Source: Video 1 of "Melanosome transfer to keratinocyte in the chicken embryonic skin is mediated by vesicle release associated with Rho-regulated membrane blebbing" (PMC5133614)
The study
The authors keep pieces of chicken embryonic skin in three dimensions and film melanocytes live, to study how melanosomes (the organelles that hold melanin) get from melanocytes to neighbouring keratinocytes.

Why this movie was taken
It is part of the first description of the live skin preparation, before any gene manipulation. Skin with epidermis and dermis was taken from an embryonic day 8 embryo of the pigmented Hypeco nera strain, laid epidermal side down in a glass-bottom dish under agarose with medium, and filmed at 38.5 °C. Single bright-field panel, no fluorescent marker; melanocytes are recognised by their dark pigment. The seven coloured dots and lines are melanosome positions and trajectories tracked by hand in ImageJ, added afterwards. One frame per second for 43 s. No clock or scale bar is visible in the frames seen.

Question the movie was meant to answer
How do melanosomes behave inside melanocytes in intact skin over tens of seconds?

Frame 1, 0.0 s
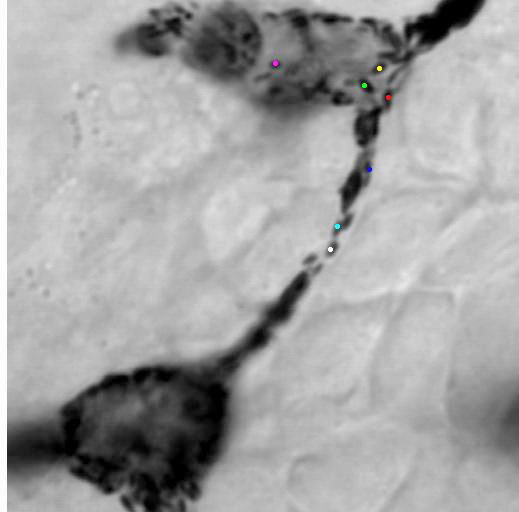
Melanocytes in this embryonic chicken skin make melanin inside melanosomes and send dendrites between the epidermal cells that will receive the pigment. In cultured mammalian melanocytes, melanosomes travel both ways along microtubules, and dynein is the likely inward motor. What sends them outward is disputed: one view has kinesin carry them and myosin Va, linked through Rab27a and melanophilin, hold them on peripheral actin; another has myosin Va itself carry them along dynamic actin (PMC4131108, PMC5482976). Chickens probably use the same linker, since a melanophilin mutation dilutes their plumage (PMC2253553). Melanin itself supplies the contrast here, so single organelles can be followed without a label. The experiment asks how they move over tens of seconds with the tissue architecture kept.

Two pigmented cell bodies lie among pale, polygonal cells, probably keratinocytes, that hold little or no visible pigment. One melanocyte is crammed with melanosomes, densest along its margin; the other has a clearer interior, where individual granules can be picked out. A slender process joins them, with pigment packed into swellings and thinning almost to single file midway. Whether one cell's dendrite spans the gap or two dendrites meet there cannot be told from this frame.

The seven tracked melanosomes sample different settings: one inside the clearer cell body, three where that body gives rise to its dendrites, and three along the thin process. Static positions cannot reveal direction or speed, so uneven packing could reflect traffic, tethering or simply varying dendrite width.

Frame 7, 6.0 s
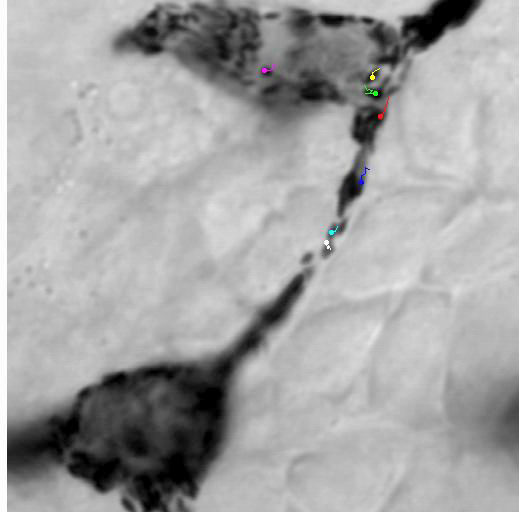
Melanosomes in the same melanocyte are making independent short runs, broken by pauses and reversals, on top of a slow slide that they share. At the dendrite base, one organelle advances quickly in the first second, slows, and nearly stalls beside the first pigment-packed swelling after 4 s. Another, farther along the dendrite, steps sideways and waits before advancing in bursts to the next swelling, whereas a neighbour at the base zigzags. This stop-and-go pattern fits motors that engage and release, with capture on actin or crowding possibly causing the stalls; these tracks cannot separate them, or tell microtubule runs from myosin Va walking on actin.

The pigment column near the heavily pigmented cell meanwhile creeps as a block toward that cell, by a little under half a melanosome length, and the swellings edge the same way. The keratinocytes alongside do not follow, so the process itself is probably being pulled or is shortening there.

In the narrow stretch, two neighbouring tracks converge, one going back toward the clearer cell body. Neither tissue drift nor the shared slide explains opposite motion, so traffic here is probably two-way, although the backward step comes mainly in the last second and a dark granule remains at its starting place.

No pigment visibly enters a keratinocyte. The sharper granules at the far end of the clearer cell probably reflect a focus change.

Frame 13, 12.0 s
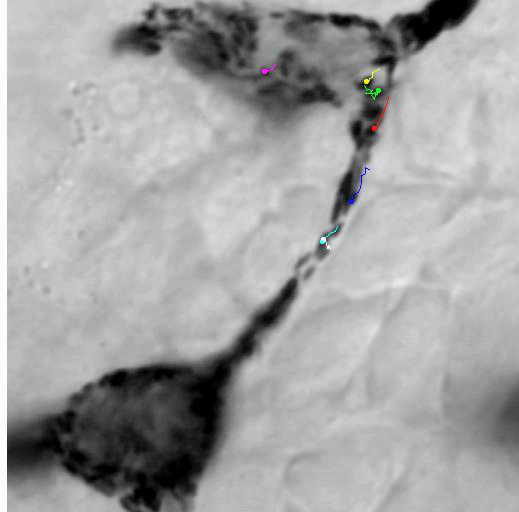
Transport along the dendrite now runs mostly away from the clearer cell body. The organelle beside the first swelling was not captured for good: it creeps onward along the swelling's edge. The next moves faster and without reversing, passing along the second swelling but not yet to its far end. The one in the narrow stretch dawdles until about 11 s, then speeds up and reaches its neighbour. These runs could be kinesin-driven, if microtubules point plus-end outward, or driven by myosin Va on actin, which carries melanosomes outward in mouse melanocytes (PMC4131108); the slow phases may reflect crowding or tethering.

Part of the advance is shared. The pigment column near the heavily pigmented cell has now slid almost one melanosome length toward that cell since the start, and the second swelling has shifted with it. The quickest runs outpace this slide; the slowest creeping may be little more than the slide itself.

The neighbour in the narrow stretch barely moves, so its backward step did not become a run and my case for two-way traffic is weaker. The two tracks overlap, which does not show fusion.

The swellings are also remodelling: the first loosens into separate clumps and the second grows slimmer, so they look like temporary queues, although a focus change may contribute. The organelle inside the cell body hardly shifts and the zigzagging one makes little headway, as if tethered or caught between opposing motors.

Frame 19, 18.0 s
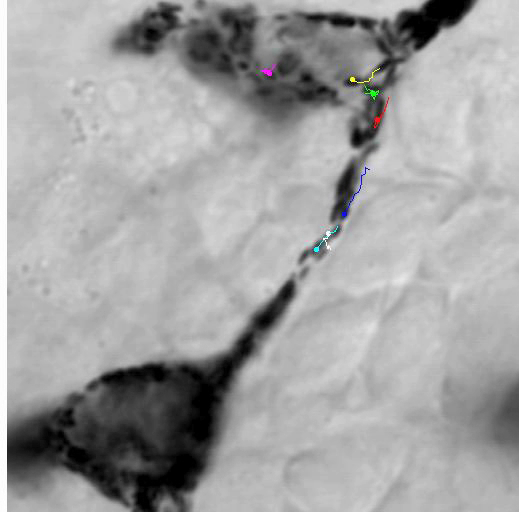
Traffic in the dendrite now runs clearly both ways, restoring the case I had weakened. The two overlapping melanosomes in the narrow stretch separate: one steps toward the heavily pigmented cell mainly in the first second, while the other starts back toward the clearer cell body after 15 s. They had only met or passed, not fused, though two organelles this close could have exchanged tracks. Either way they leave in opposite directions, which bulk flow in so thin a process cannot explain and which fits independent runs. Dynein could drive one and kinesin or myosin Va the other, but track polarity is unproven.

The shared slide dies away by about 15–18 s, with the pigment column near the heavily pigmented cell displaced by about one melanosome length.

The organelle beside the first swelling steps backward within a second and then stalls, so even a long outward run can be reversed. Another, at the dendrite base, drifts into the cell body until 15 s, then nearly stops. The one along the second swelling waits, runs from 14 to 16 s, and now nears the far end. The zigzagging and cell-body organelles remain confined, as if tethered or obstructed.

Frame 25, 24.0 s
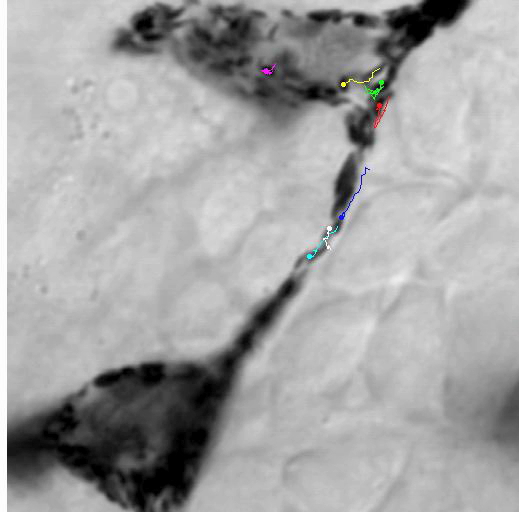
Melanosome motion in the dendrite is now mostly short single steps between waits, in both directions. The organelle beside the first swelling steps backward again between 19 and 20 s, then nearly stops, with about three-quarters of its outward run undone. Such a reversal probably means that motors of both directions sit on one organelle and trade control, though a push from neighbouring granules could add to it.

In the narrow stretch, the two melanosomes that had met stay almost still until 21 s, then step further apart, which strengthens the case for independent two-way traffic. The one at the end of the second swelling is parked, as if tethered or blocked by crowded pigment. The organelle entering the clearer cell body makes a small step inward, waits, then steps again in the last second. The zigzagging granule leaves its small patch, so it is less firmly held than I suggested; the one inside the cell body only jiggles.

In the heavily pigmented cell, melanosomes clear from one stretch of the margin: the dark row, continuous until about 17 s, opens a gap beside the base of the process that widens until about 23 s. The rest of the row stays just as dark and sharp, so a focus change alone is unlikely and the granules there have probably moved away. No pigment visibly reaches a keratinocyte.

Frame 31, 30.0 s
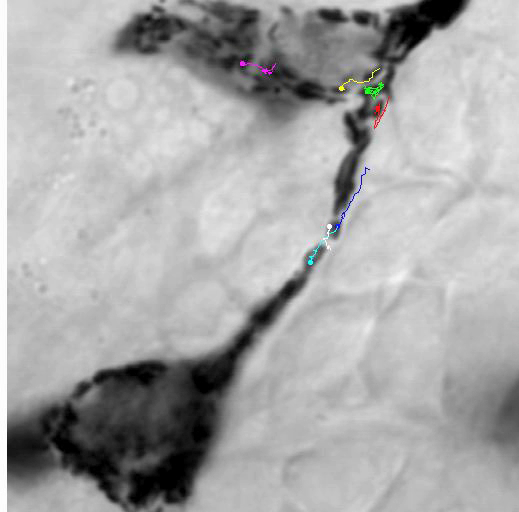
The melanosome that had jiggled inside the clearer cell body now makes its first directed run, travelling steadily away from the dendrite from 24 to 28 s and then stopping. That favours a reversible hold over permanent attachment. Probably it let go of actin or escaped an even pull between opposing motors, then ran along a microtubule, though its direction does not identify the motor.

In the dendrite, the organelle parked at the end of the second swelling restarts after 25 s, runs outward until 28 s and stops near its almost motionless neighbour, so that stop was temporary too. The leading one only steps slightly onward around 29 s, while the one beside the first swelling shifts out and back with little net gain. The zigzagging granule's escape was brief: by 28 s it is back in its old patch.

Pigment now bridges the two swellings, and the second shows lengthwise streaks, perhaps melanosomes aligned on parallel tracks, although focus could contribute. At the other end, the separate granules ahead of the heavily pigmented cell's column close up with it. That cell's marginal row keeps the gap beside the base of the process.

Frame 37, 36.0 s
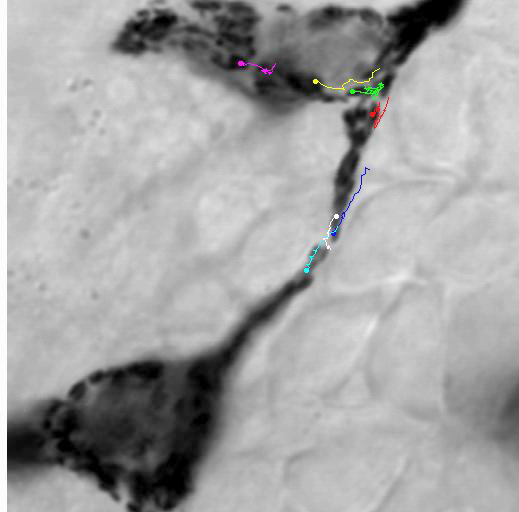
Inward traffic now dominates at the dendrite base. The melanosome that had entered the clearer cell body makes a fairly steady run deeper inside from 30 to about 34 s, then nearly stops. The zigzagging granule finally leaves its patch, jumping the same way at 32–33 s and stepping further after 34 s. Its hold was therefore reversible too. If microtubule minus ends lie toward the cell centre, dynein probably drives both, and their different timing argues against shared flow.

In the narrow stretch, one melanosome steps back toward this cell in three jumps and passes another creeping outward; a third also creeps outward. Even this thin process thus lets opposite traffic pass, perhaps on separate tracks. The organelle beside the first swelling edges slightly outward, and the one deep in the cell body stays parked.

The process itself is now visibly bent between the narrow stretch and the heavily pigmented cell, where it had been nearly straight. The keratinocytes on either side show no matching shift, so its tension has probably changed, or a cell at one end has moved it. In the heavily pigmented cell, the end of the marginal row away from the process joins up and then separates into beads again by 36 s, so these melanosomes do not simply stay anchored. The gap beside the base of the process persists.

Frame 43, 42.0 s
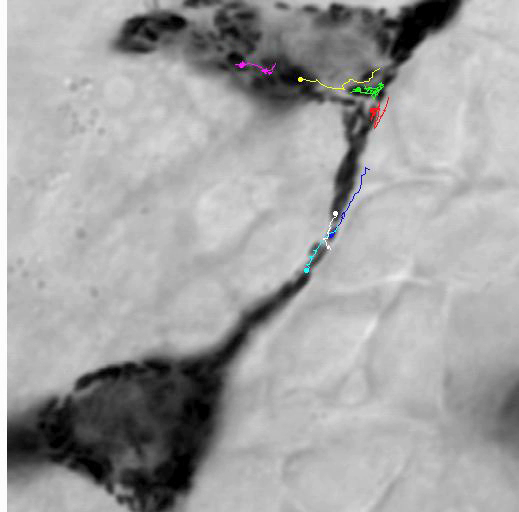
Melanosome traffic in the narrow stretch has quietened, while one inward run continues in the clearer cell body. The organelle travelling deeper there waits, jumps further inward at 38–39 s, then only creeps: another brief run, probably dynein-driven if microtubule minus ends lie that way. The once-zigzagging granule does not follow. It steps back toward the dendrite, inward and back again between 38 and 41 s, so its release led to renewed back-and-forth movement, as if opposing motors were again trading control. The organelle beside the first swelling also shifts out and back between 36 and 38 s, then a little further back by 40 s. The one deep in the cell body jiggles.

In the heavily pigmented cell, the beads along the margin join into a nearly continuous row by about 39–41 s. The gap between this row and the base of the process stays open until then and begins to fill only in the last second. Melanosomes probably slide along cortical actin there, although focus could contribute and the joined row does not show fusion.

Over these 42 s, melanosomes mostly wait, with short, reversible runs that differ from one organelle to the next. No pigment visibly enters a keratinocyte, so the movie shows traffic within melanocytes, not transfer.

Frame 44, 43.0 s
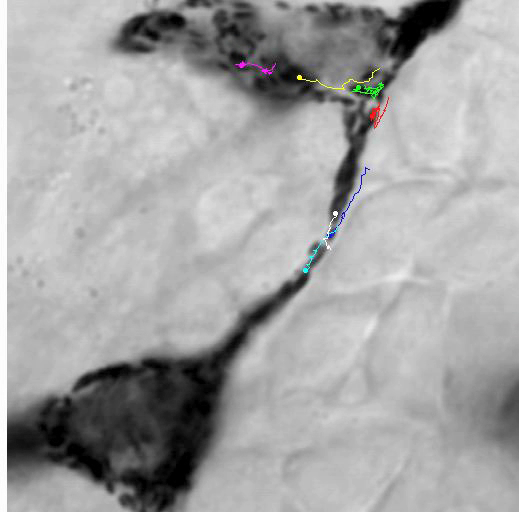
The melanosomes mostly wait during this last second. The one beside the first swelling shifts slightly outward along the dendrite, while the one that had run into the clearer cell body barely creeps. The other five tracked organelles, including all three in the narrow stretch, stay essentially in place. One second is too short to tell a weak motor step from jiggling on a tether, so this interval neither starts a new run nor shows permanent capture.

In the heavily pigmented cell, the marginal row keeps its extent and a small break remains along it. Slight changes in how sharply its granules resolve are within what focus could produce. My suggestion that melanosomes slide along cortical actin there therefore stays tentative. No pigment visibly enters a keratinocyte.

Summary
Melanocytes in this skin shuttle melanosomes through cell bodies and a slender connecting process, probably using motors that pull in opposite directions, with pauses from actin tethering or crowding. From 0 to 12 s, melanosomes in the process moved mostly away from the clearer cell, partly because the pigment in the process slid the same way; near the heavily pigmented cell this slide reached about one melanosome length by 18 s. By 18–24 s, two that had met in the narrow stretch parted in opposite directions, and one beside the first swelling had undone about three-quarters of its outward run. One deep in the cell body jiggled, ran from 24 to 28 s, then stopped. Between 30 and 36 s, two melanosomes at the dendrite base moved into the cell body, while others in the narrow stretch passed in opposite directions. By 42–43 s most were waiting.

The pigment-packed swellings loosened and became bridged, so they look like temporary queues. In the heavily pigmented cell, the row of melanosomes along the margin opened a gap beside the process from about 17 s, which began to fill only at 42 s. No pigment visibly entered a keratinocyte.

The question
In intact skin, melanosomes move individually and intermittently over tens of seconds: they wait or jiggle, make runs of a few seconds, and can reverse. The movie answers this clearly for general behaviour, but only partly for quantity and mechanism. The best evidence is the meeting at 12 s and parting by 24 s, the outward run largely undone by 24 s, the cell-body run at 24–28 s and the opposite passing at 30–36 s.

Seven hand-picked melanosomes along one cell and process cannot give population rates. Tissue drift, just under one melanosome length over 43 s, and the shared slide make small steps and slow creeping uncertain, and no visible scale bar means no absolute speeds. Motors, tracks and tethers were not visible, and whether outward runs use kinesin or myosin Va is disputed in mouse melanocytes (PMC4131108, PMC5482976).

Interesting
1. The two swellings, separate at 0 s, are bridged by pigment from about 27 s to the end. They may be traffic jams rather than fixed stores or packages for transfer. I am moderately sure; focus could contribute. Membrane and microtubule labels with fast z-stacks would test this.

2. The process links two melanocytes and carries traffic both ways. It could be one dendrite or two touching ones, and whether pigment crosses between cells is unknown. I am confident of the two-way motion, but not of any exchange. Mosaic membrane labels and photoconverted melanosomes would show whether there is a boundary and whether anything crosses it.

3. The process moves as a whole: its pigment column slides toward the heavily pigmented cell until about 15–18 s, and the process has bent by 36 s, while the neighbouring keratinocytes hardly shift. The marginal gap opens beside its base as the slide ends. Actomyosin pulling in that cell might move dendrite and pigment together. I am confident of the slide and the gap, but not of the cause. Membrane and actin labels, with Rho kinase or myosin inhibition, would test it.

